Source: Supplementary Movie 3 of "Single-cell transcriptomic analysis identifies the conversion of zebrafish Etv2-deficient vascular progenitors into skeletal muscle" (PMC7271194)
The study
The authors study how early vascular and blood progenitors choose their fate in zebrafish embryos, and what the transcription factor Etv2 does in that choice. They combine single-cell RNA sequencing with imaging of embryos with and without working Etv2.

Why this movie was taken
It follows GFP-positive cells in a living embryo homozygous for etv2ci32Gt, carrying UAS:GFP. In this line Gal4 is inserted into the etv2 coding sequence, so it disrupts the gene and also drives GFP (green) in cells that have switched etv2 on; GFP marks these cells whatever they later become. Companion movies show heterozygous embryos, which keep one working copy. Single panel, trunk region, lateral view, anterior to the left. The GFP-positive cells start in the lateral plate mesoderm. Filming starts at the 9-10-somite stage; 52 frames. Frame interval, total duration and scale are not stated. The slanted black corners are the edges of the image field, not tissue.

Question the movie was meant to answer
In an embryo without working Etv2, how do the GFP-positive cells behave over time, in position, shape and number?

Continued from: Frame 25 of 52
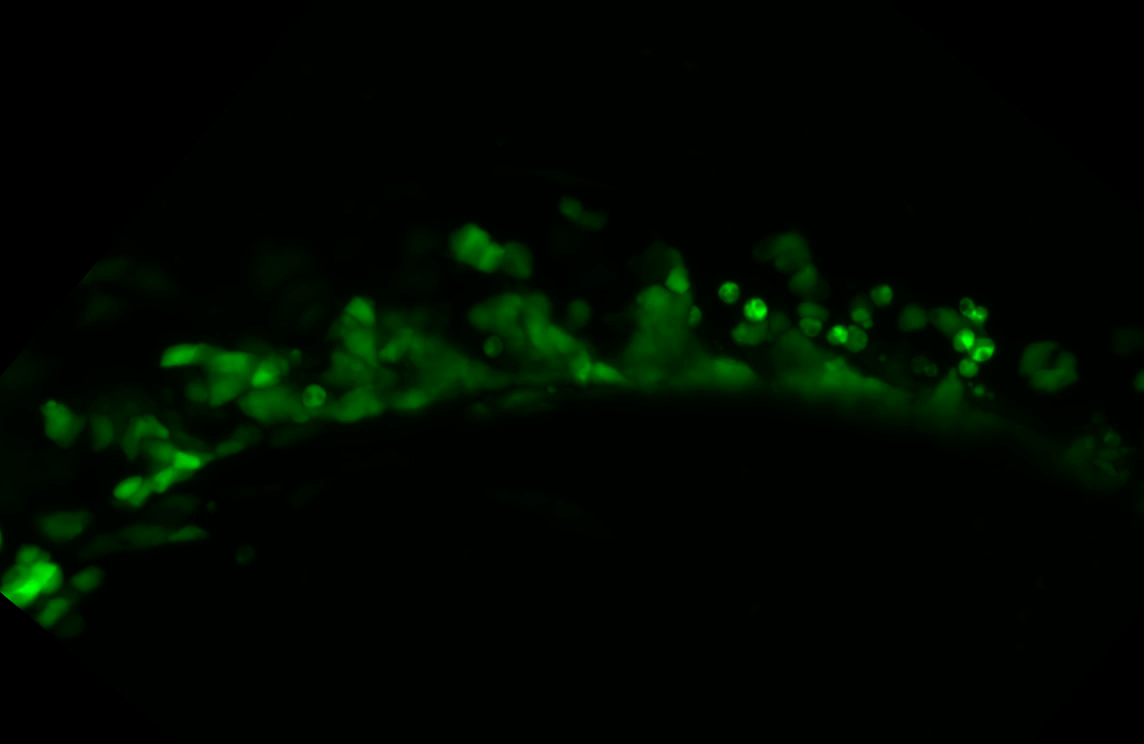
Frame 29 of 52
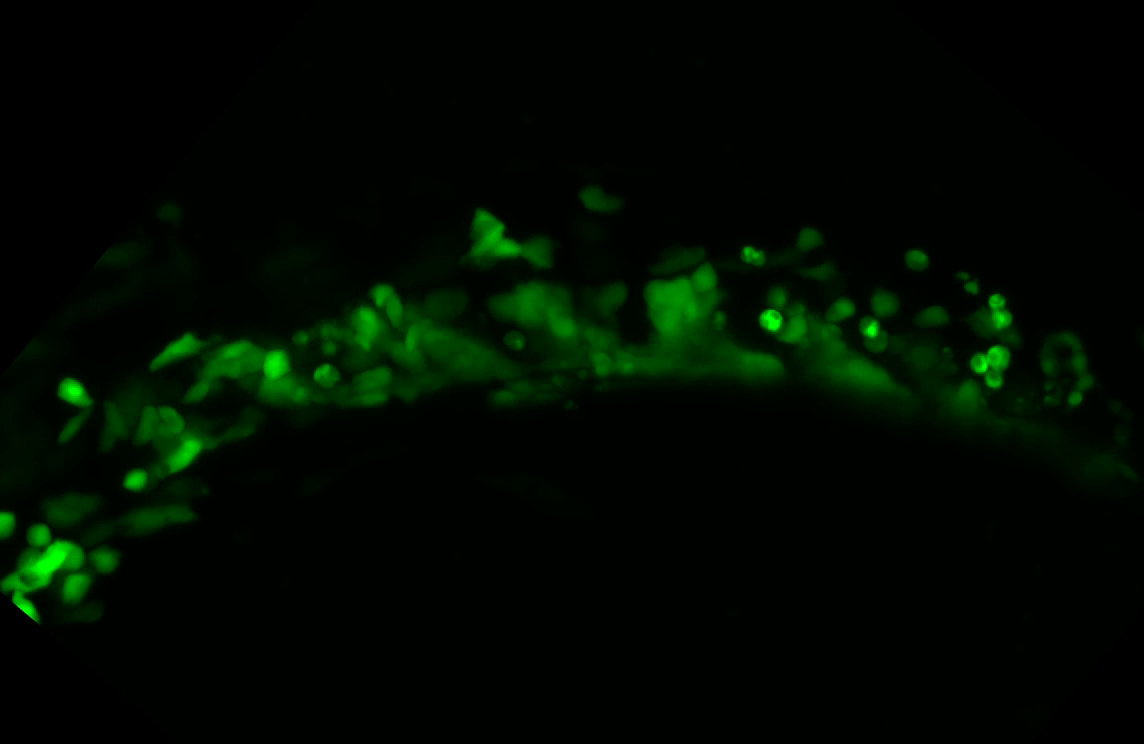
Probable apoptosis takes in a larger posterior cell, while anterior progenitors without Etv2 loosen from one another. The posterior cell, already crescent-shaped around a dark centre, breaks into a ring of small lumps over several frames, as a dying cell would. The curved dorsal group nearby thins and splits into separate pieces. Two further sites join in: the bright base of the stripe between two mounds turns granular and sheds small bodies, and a few round bodies emerge behind the anterior dorsal network. The anterior dark-spotted cell remains a single round body beside the stripe, so it has not divided.

Surviving cells still change shape. The foremost cell of the anterior network parts from its neighbours and becomes a tapered spindle, but barely advances beyond the shared tissue shift. At the anterior end, a tight cluster loosens into rounded cells. Farther dorsal, one cell turns angular and keeps a narrow bridge to its neighbour. The most dorsal two-lobed cell becomes one curved body, so my suggestion of division there is weakened. Protrusion and elongation persist, yet the cells do not assemble into a vessel cord.

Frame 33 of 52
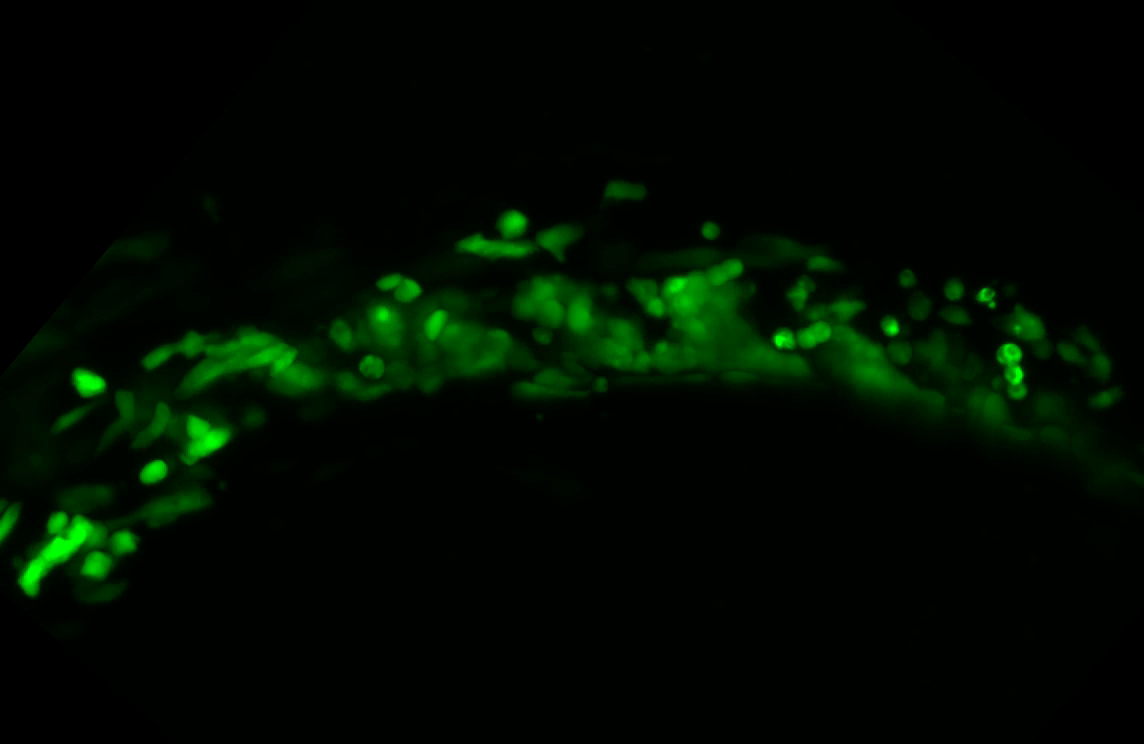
Mutant progenitors are re-forming contacts and lengthening anteriorly, so the loosening I described there was at least partly temporary. The spindle cell at the front of the dorsal network regains contact with cells behind it, and a bright, rounded cell in that network stretches until several slender cells lie side by side. At the anterior end, cells join into a short, bright rod. Without Etv2, cells can therefore still align and adhere, but alignment does not prove endothelial identity; another elongating mesodermal fate, such as muscle, is possible.

Farther dorsal, the angular cell resolves into one rounded cell above a flat, elongated one. Division, or two overlapping cells separating, could explain this. A few dim, elongated cells also lie along the axis above the posterior mound.

The mounds themselves change character: their smooth outlines break up into heaps of small, rounded cells, so these progenitors are taking neither the fibre-like shape nor that of a vessel. They may be blood precursors or cells starting to die.

Posteriorly, the ring of lumps opens and scatters, supporting fragmentation, while the bright bodies beside it restack. The anterior dark-spotted cell stays round and undivided. No continuous axial vessel cord has formed.

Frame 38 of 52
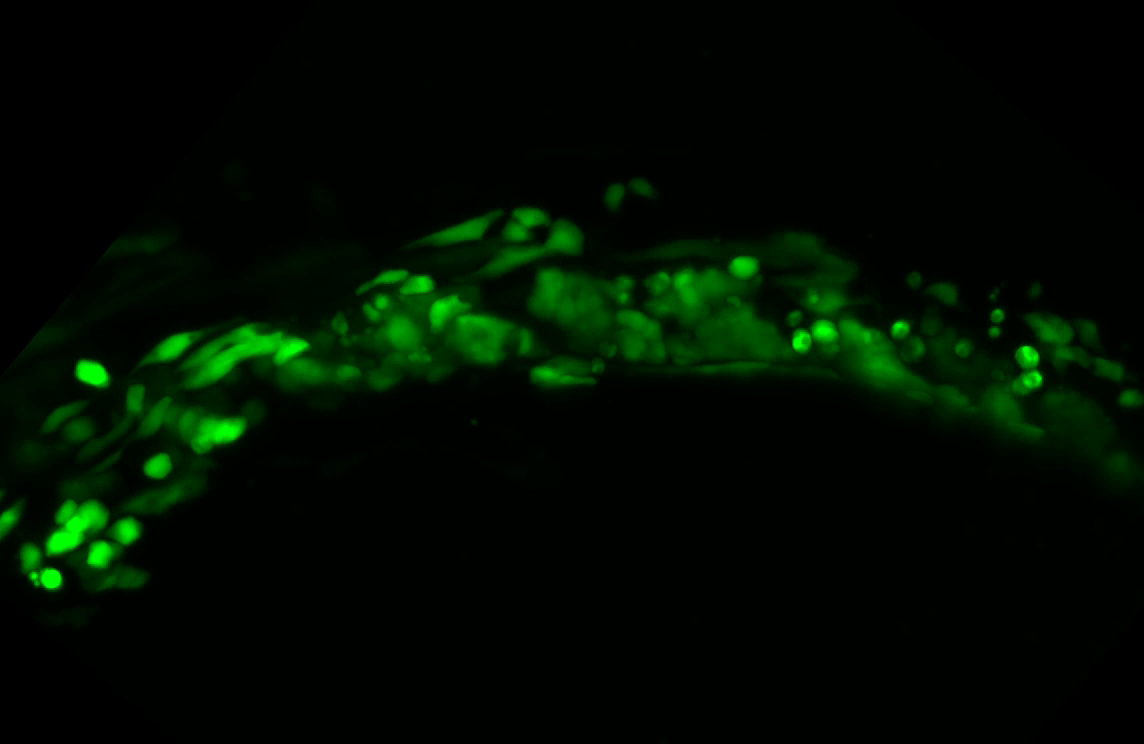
Probable apoptosis becomes plain among the anterior progenitors, while surviving mutant cells elongate further. The anterior rod holds together for several frames, then its end abruptly breaks into bright beads, leaving one round body beside tiny fragments. Regained contact therefore did not protect those cells. Cells above the anterior stripe also fragment into small beads. The round, dark-spotted cell does not: it slips behind them and shifts a little way posteriorly, still one body without daughters. It may be a slowly dying cell or a vacuolated one of another kind. An isolated round body dorsal to the stripe shrinks and disappears, consistent with clearance, though no phagocyte is labelled.

Survivors in the anterior dorsal network become slimmer, tapered and parallel, and the dim elongated cells above the posterior mounds lengthen into strands. Farther dorsal, spindle and rounded cells connect around small dark gaps; these need not be vessel lumens, and no continuous axial cord forms. The most dorsal curved body narrows in the middle and separates into two small cells or fragments; division, two adhering cells parting or late fragmentation all remain possible.

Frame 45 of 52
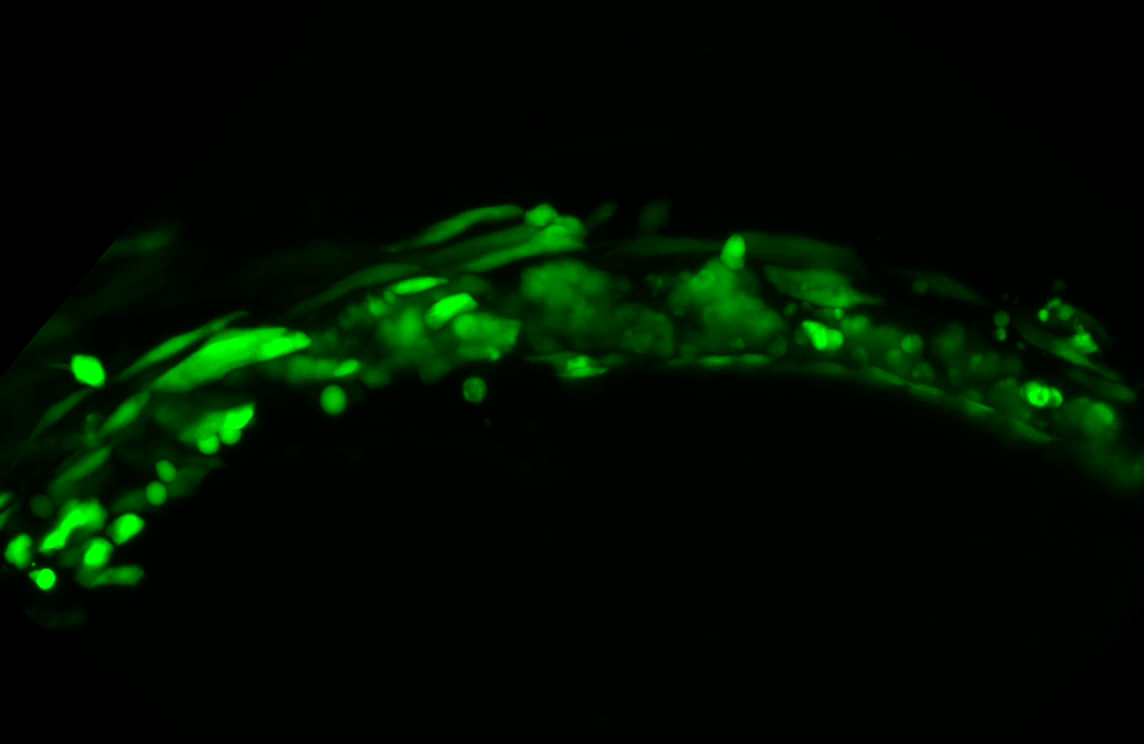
Without working Etv2, surviving progenitors increasingly take on a fibre-like shape, probably a switch towards skeletal muscle. The slender anterior cells lengthen and pack into a broad, tapered bundle. Farther dorsal, the spindle and rounded cells draw out into long parallel strands and the small gaps between them mostly close, so those gaps were not lasting lumens. A bright cell beside an anterior mound, the descendant of the wedge that left the stripe earlier, swings from upright to lie along the trunk axis. Shape alone does not prove muscle, but a stripe-derived cell joining this pattern argues against all fibres being somite cells that lit up late.

Proliferation also persists. Ventral to the anterior bundle, one round cell pinches into two smooth, similar-sized cells that stay separate, which strongly suggests division. The most dorsal pair also moves apart and lengthens while dimming, favouring two living cells over late fragments.

The dark-spotted cell moves ventrally out of the stripe onto the yolk, still round and undivided, and a smooth round cell appears there too; blood cells or extruded cells are both possible. Posteriorly, a large cell among the dorsal strands rounds up, turns lumpy and breaks into fragments, so probable death continues.

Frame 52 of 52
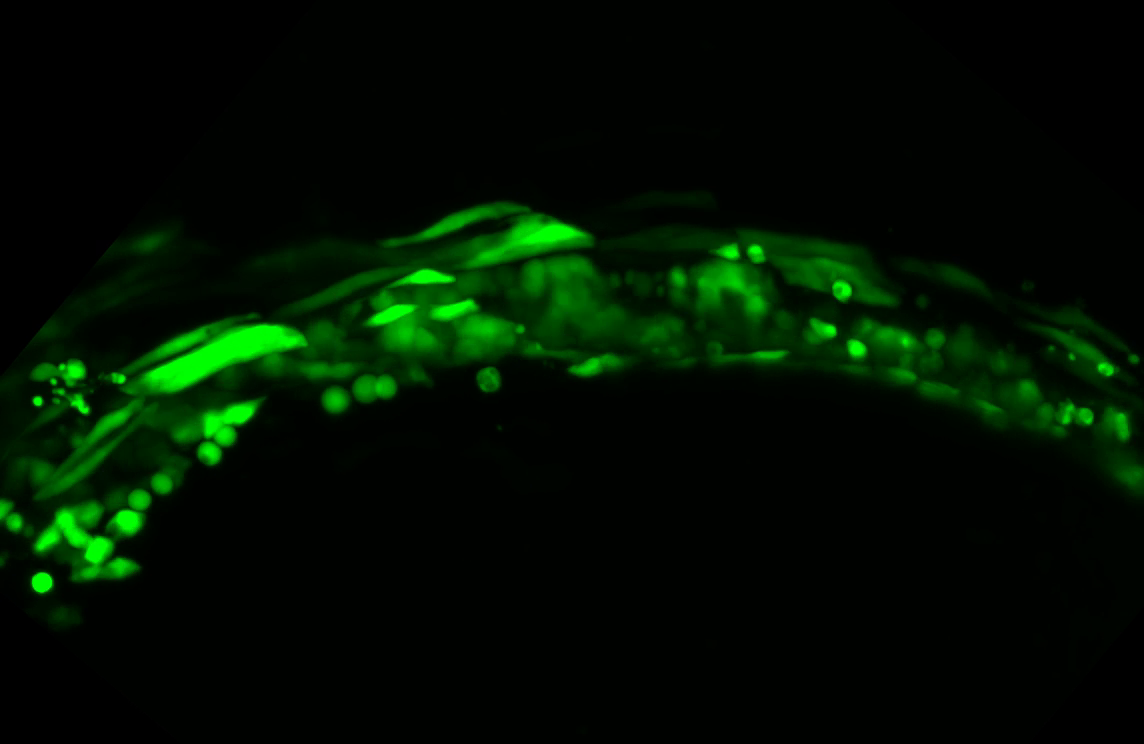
By the end of the movie, progenitors without working Etv2 show two main outcomes, probable apoptosis and a muscle-like shape, while others stay round. The clearest death is anterior: a bright, angular cell holds together for most of this interval, then blebs and shatters into scattered beads within about two frames, with no daughters. The cell capping the posterior mound also gives way to small round bodies. Farther posteriorly, fragment clusters disperse, consistent with clearance.

Survivors keep elongating. The anterior bundle becomes smoother and more compact, spindles ventral to it lengthen in parallel, and the blunt ends of the dorsal strands become a tapered fibre. The former wedge cell pushes out a thin anterior process, which fills until two bright spindles lie in line. This supports a switch to skeletal muscle, though no muscle marker confirms it.

Beneath the stripe, one smooth round cell over the yolk becomes a row of three. A short neck reaches it from the stripe just before, so newcomers probably drop out of the stripe, though one could divide. Their intact form makes a blood lineage plausible. No continuous axial vessel cord has formed; the heterozygous companion embryo has a dense band with sprouts by this frame number.

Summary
Trunk lateral plate progenitors switch on etv2, whose product normally drives endothelial genes. In this homozygous mutant the locus still drives Gal4, so GFP reports activation without functional Etv2. No frame interval is given, so times are frame numbers. At frame 1 the progenitors form a nearly continuous stripe, and by frame 8 most stay in it. Faint cells already lying dorsally sharpen as GFP accumulates, while others leave the stripe in fingers, columns and mounds, mainly at frames 13-24. Some stripe cells condense and fragment from about frames 7-13, probably by apoptosis, and round bodies collect along the stripe's dorsal edge by frames 17-24. From about frame 33 some survivors become slender and parallel, and by frames 45-52 they form long, tapered, muscle-like fibres; the mounds become heaps of rounded cells. No continuous axial vessel cord appears. In the heterozygous companion movie, cells leave the anterior stripe by frames 8-13, form a dense band by frame 24 and send out sprouts from about frame 44.

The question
The movie answers partly. Position: progenitors start dorsally later than in the heterozygote, by roughly 5-10 frames anteriorly if the intervals match, and scatter rather than assembling into a cord (frames 13, 24, 52). Late GFP onset and tissue growth explain part of the shift. Shape: many cells become round or fragment (frames 13-52), while a subset elongates into aligned fibres (frames 33-52). A close-up of this same embryo follows one cell from the stripe into such a fibre, so at least that fibre is stripe-derived. Number: repeated fragmentation implies loss, and one ventral anterior cell almost certainly divides at frames 39-40, but overlap, drift and changing GFP prevent a net count. Shape is answered clearly, position partly, and number poorly. No marker proves identity, but a muscle switch fits mouse work, where Etv2-reporter cells lacking Etv2 raise skeletal muscle genes (PMC3708712). One heterozygous embryo supports, but cannot prove, that Etv2 loss causes these behaviours.

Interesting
First, probable death is most abundant early in the posterior half (frames 7-24) and obvious anteriorly only by frames 27-38, although a few round anterior bodies appear by frames 13-20. Normal angioblast migration runs from anterior to posterior (PMC8863375), so cells that stay longest in the stripe may be the most at risk. Confidence is low to moderate. Test with a live caspase reporter, cell tracking and caspase inhibition.

Second, not every round, dark-spotted body is a cell breaking up. One anterior body rounds out of the stripe at frame 20, stays whole for over 30 frames and moves onto the yolk at frames 40-41, whereas other cells shatter within a few frames. It could be a slowly dying extruded cell or a living vacuolated cell, such as a phagocyte. Confidence in its persistence is high, in its identity low. Test with membrane, caspase and macrophage reporters.

Third, smooth, round cells line the yolk beneath the anterior stripe by frame 52, and a dim mass of rounded cells persists between yolk and fibres. Primitive erythroid cells are the better guess: zebrafish lacking Etv2 still specify them, though later lose them by apoptosis, whereas primitive myeloid cells fail to form (PMC2654924). Confidence is low, since dying cells also round up. Test by photoconverting single progenitors, then staining for gata1, mpx and a muscle marker.

